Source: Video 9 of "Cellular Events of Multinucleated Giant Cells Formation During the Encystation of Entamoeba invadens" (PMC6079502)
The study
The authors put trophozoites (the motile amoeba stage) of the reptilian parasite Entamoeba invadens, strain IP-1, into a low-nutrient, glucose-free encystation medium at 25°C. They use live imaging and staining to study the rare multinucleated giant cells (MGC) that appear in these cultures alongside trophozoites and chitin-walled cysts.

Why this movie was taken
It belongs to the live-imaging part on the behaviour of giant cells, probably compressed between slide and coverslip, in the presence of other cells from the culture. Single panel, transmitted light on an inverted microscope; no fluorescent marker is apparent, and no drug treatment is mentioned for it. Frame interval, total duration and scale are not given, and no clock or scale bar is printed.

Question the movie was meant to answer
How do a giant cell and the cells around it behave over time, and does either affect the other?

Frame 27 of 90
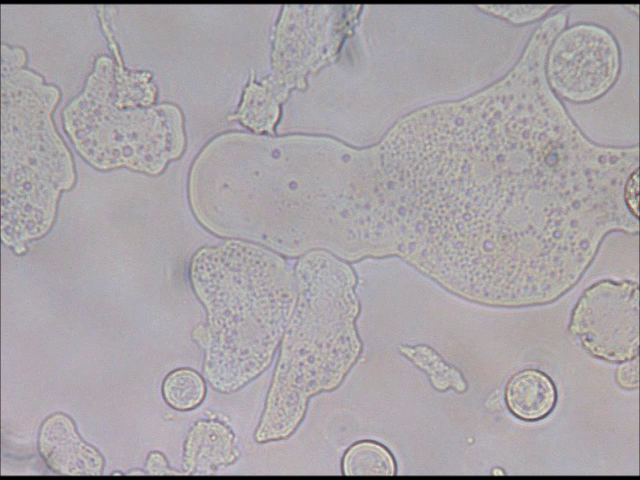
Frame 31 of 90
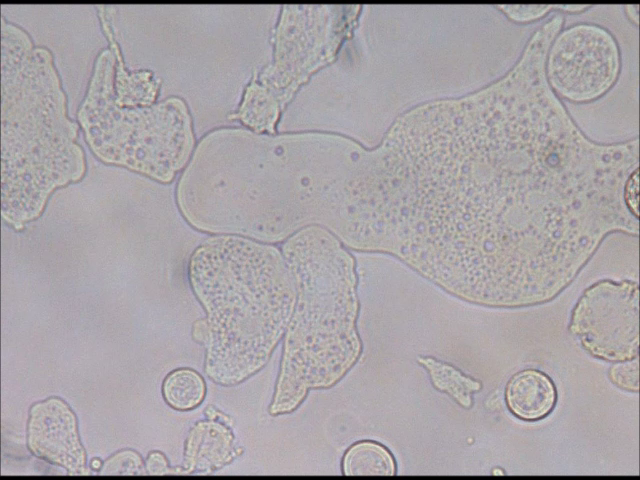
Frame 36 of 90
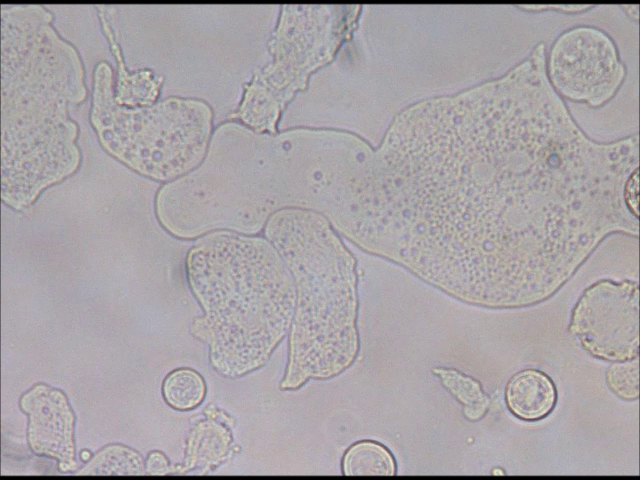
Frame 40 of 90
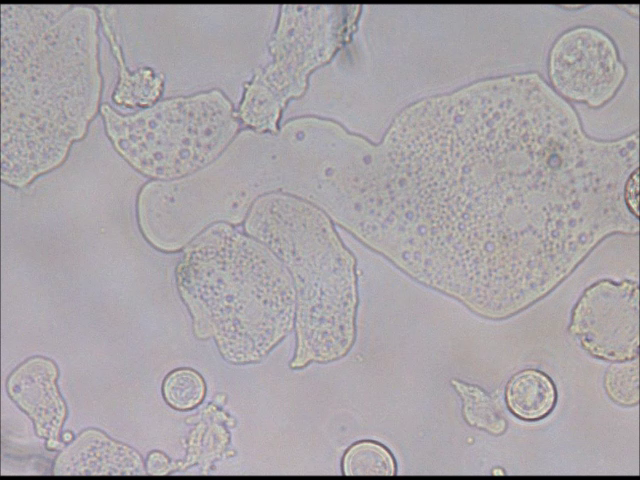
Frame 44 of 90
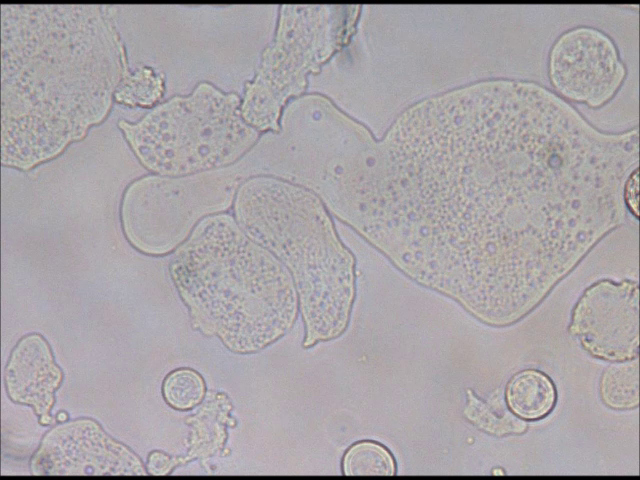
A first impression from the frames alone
The giant's lobe is severed where two trophozoites press on it from opposite sides. Seen: the companion's dome indents the lobe from beneath while the upper trophozoite lies flattened along the opposite face. The waist thins between them (36-45), and by frame 49 the companion occupies the gap and the lobe's end has its own closed rim. By frame 53 both cut ends are rounding and no leak is visible. Known: other work describes midwife trophozoites in dividing E. invadens, so assistance itself is not new. Inference: the upper cell may act as an anvil for the companion's wedge, making this a two-cell pinch of an organelle-poor lobe, not one cell severing a bridge stretched between daughters that crawl apart. The giant's body granules hardly move, so traction by the giant looks minor. The cut falls between two images, so the giant's own constriction is not excluded.

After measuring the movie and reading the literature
Giant amoeba's lobe cut between two small amoebae
In one event, a broad, granule-poor lobe of a giant amoeba was cut off where two ordinary amoebae closed in from opposite sides, and the cut piece stayed sealed to the end of the movie; whether their pressing caused the cut was not tested.

Giant cells of Entamoeba invadens divide by crawling apart, and ordinary trophozoites are reported to help by severing the thin bridge between daughters. This movie holds one event of that family with an unusual geometry.

The decisive tests are missing. Nobody removed a neighbour, pressed a lobe or labelled actin here, and the cut lies unseen between frames 44 and 49. Cause is therefore untested.

What is seen: the giant has a granule-packed body and a broad, clear lobe. A companion trophozoite domes into the lobe from below while a second spreads along the opposite face. About 20 of the 90 frames are distinct, and fixed cysts show no drift. The waist goes from about 115 px at frame 27 to 93, 79, 59 and 19, and is closed by 49. In the last resolved step the upper face moved about 19 px and the lower about 21, so the upper cell is not a passive anvil. In the step before, the values were 3 and 8 px, on another axis. The severed piece kept its area within 2% and rounded up. The giant's older neck was elsewhere.

Several measurements go against a simple two-cell pinch. Lobe granules already flowed towards the body before the upper cell touched, and still did after the cut; the left-hand granule moved slightly back in the step of greatest closure. The lobe tip advanced about 80 px meanwhile. Body granules stayed nearly still, which does speak against the giant's body hauling itself away.

The geometry did not repeat: it is seen in 1 of 5 fission events looked at around the break. The other four, in Videos 4, 5 and 8, are thin bridges; Video_8's first has one trophozoite at the bridge just before the cut. Videos 6 and 7 were not resolved event by event.

By the text's numbering, the authors cite this movie for trophozoites severing a bridge; Fig. 5B shows thin bridges. Fig. 4 was not opened as an image. The nearest paper opened, on E. histolytica, reports helper rupture of a thin bridge in 14 of 40 divisions. In Dictyostelium, neighbours can be carried to a furrow by cortical flow, so a furrow made by the giant is not excluded.

I judge it a new case of a known kind. Neighbours probably shaped and placed this cut (about 70%); that both were needed is about 25%. What remains new is one example: a broad lobe, without an earlier furrow at the site, cut between two advancing trophozoites.

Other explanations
1. One-cell midwifery with an incidental upper neighbour, about 45%. For: the authors' account; Video_8's first cut, one trophozoite at the bridge; the companion fills the gap; it advanced more from 36 to 40. Against: the upper face supplied about half the closure from 40 to 44.
2. The giant constricts itself and the neighbours fill or are drawn into the furrow, about 20%. For: neighbours are carried to furrows by cortical flow in Dictyostelium (PMC6562445); granule flow is not timed to the pinch; the final step is unseen. Against: no furrow at this site before contact; indentations match the neighbours' outlines.
3. Tearing by opposite crawling, as the paper describes for Fig. 4A, about 5%. For: lobe tip moves about 80 px; granule flow continues after the cut. Against: body granules nearly still; no long thin bridge.
4. Overlap or an out-of-focus tether, about 5%. For: single focal plane. Against: the piece moves well away by 90 with a closed rim and constant area.
5. Splice artefact: no sign of one; fixed cysts stay put and positions progress continuously.

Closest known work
Nearest, opened (passages): PMC2659751. E. histolytica helper cells rupture a thin bridge in 14 of 40 divisions; anucleate daughters also reported. Same: mechanical help by a neighbour. Differs: thin bridge between parts that pull away from each other, helper crosses it.
PMC6079502 (opened): same movie; trophozoites probably sever bridges; no two-sided geometry or measurement in the passages read.
PMC6562445 (opened, passages and one section): Dictyostelium midwives penetrate under an existing furrow, shorten cytokinesis and lower traction; guided by cortical flow.
Biron et al. 2001: not opened, known through citing papers.
PMC7349700: search abstract only; unilateral furrows in multinucleate Dictyostelium.
Left as new: one example of a broad lobe, with no earlier furrow at the site, cut between two advancing neighbours.

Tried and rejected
Automatic minimum waist before frame 44 was not used, as it fell elsewhere on the lobe. Tip positions before 27 in a check caught a different edge and were discarded. Body phase correlation might be biased by static texture, so block matching was added.
Two-way granule flow as proof of squeezing: rejected, because rightward flow starts before the upper cell's contact and continues after the cut.
Video_8 frame 141 looked like an opposed pair, but only one trophozoite is at the bridge by 143, before the cut at 145; in the second scene the upper bridge parts between 248 and 250 while the trophozoite is at the lower one, so assistance at that break is not clear.
Video_5: cysts on one side and a trophozoite on the other at 44, but it has moved off before the thin bridge parts between 53 and 57.
Physical speeds: no clock or scale.

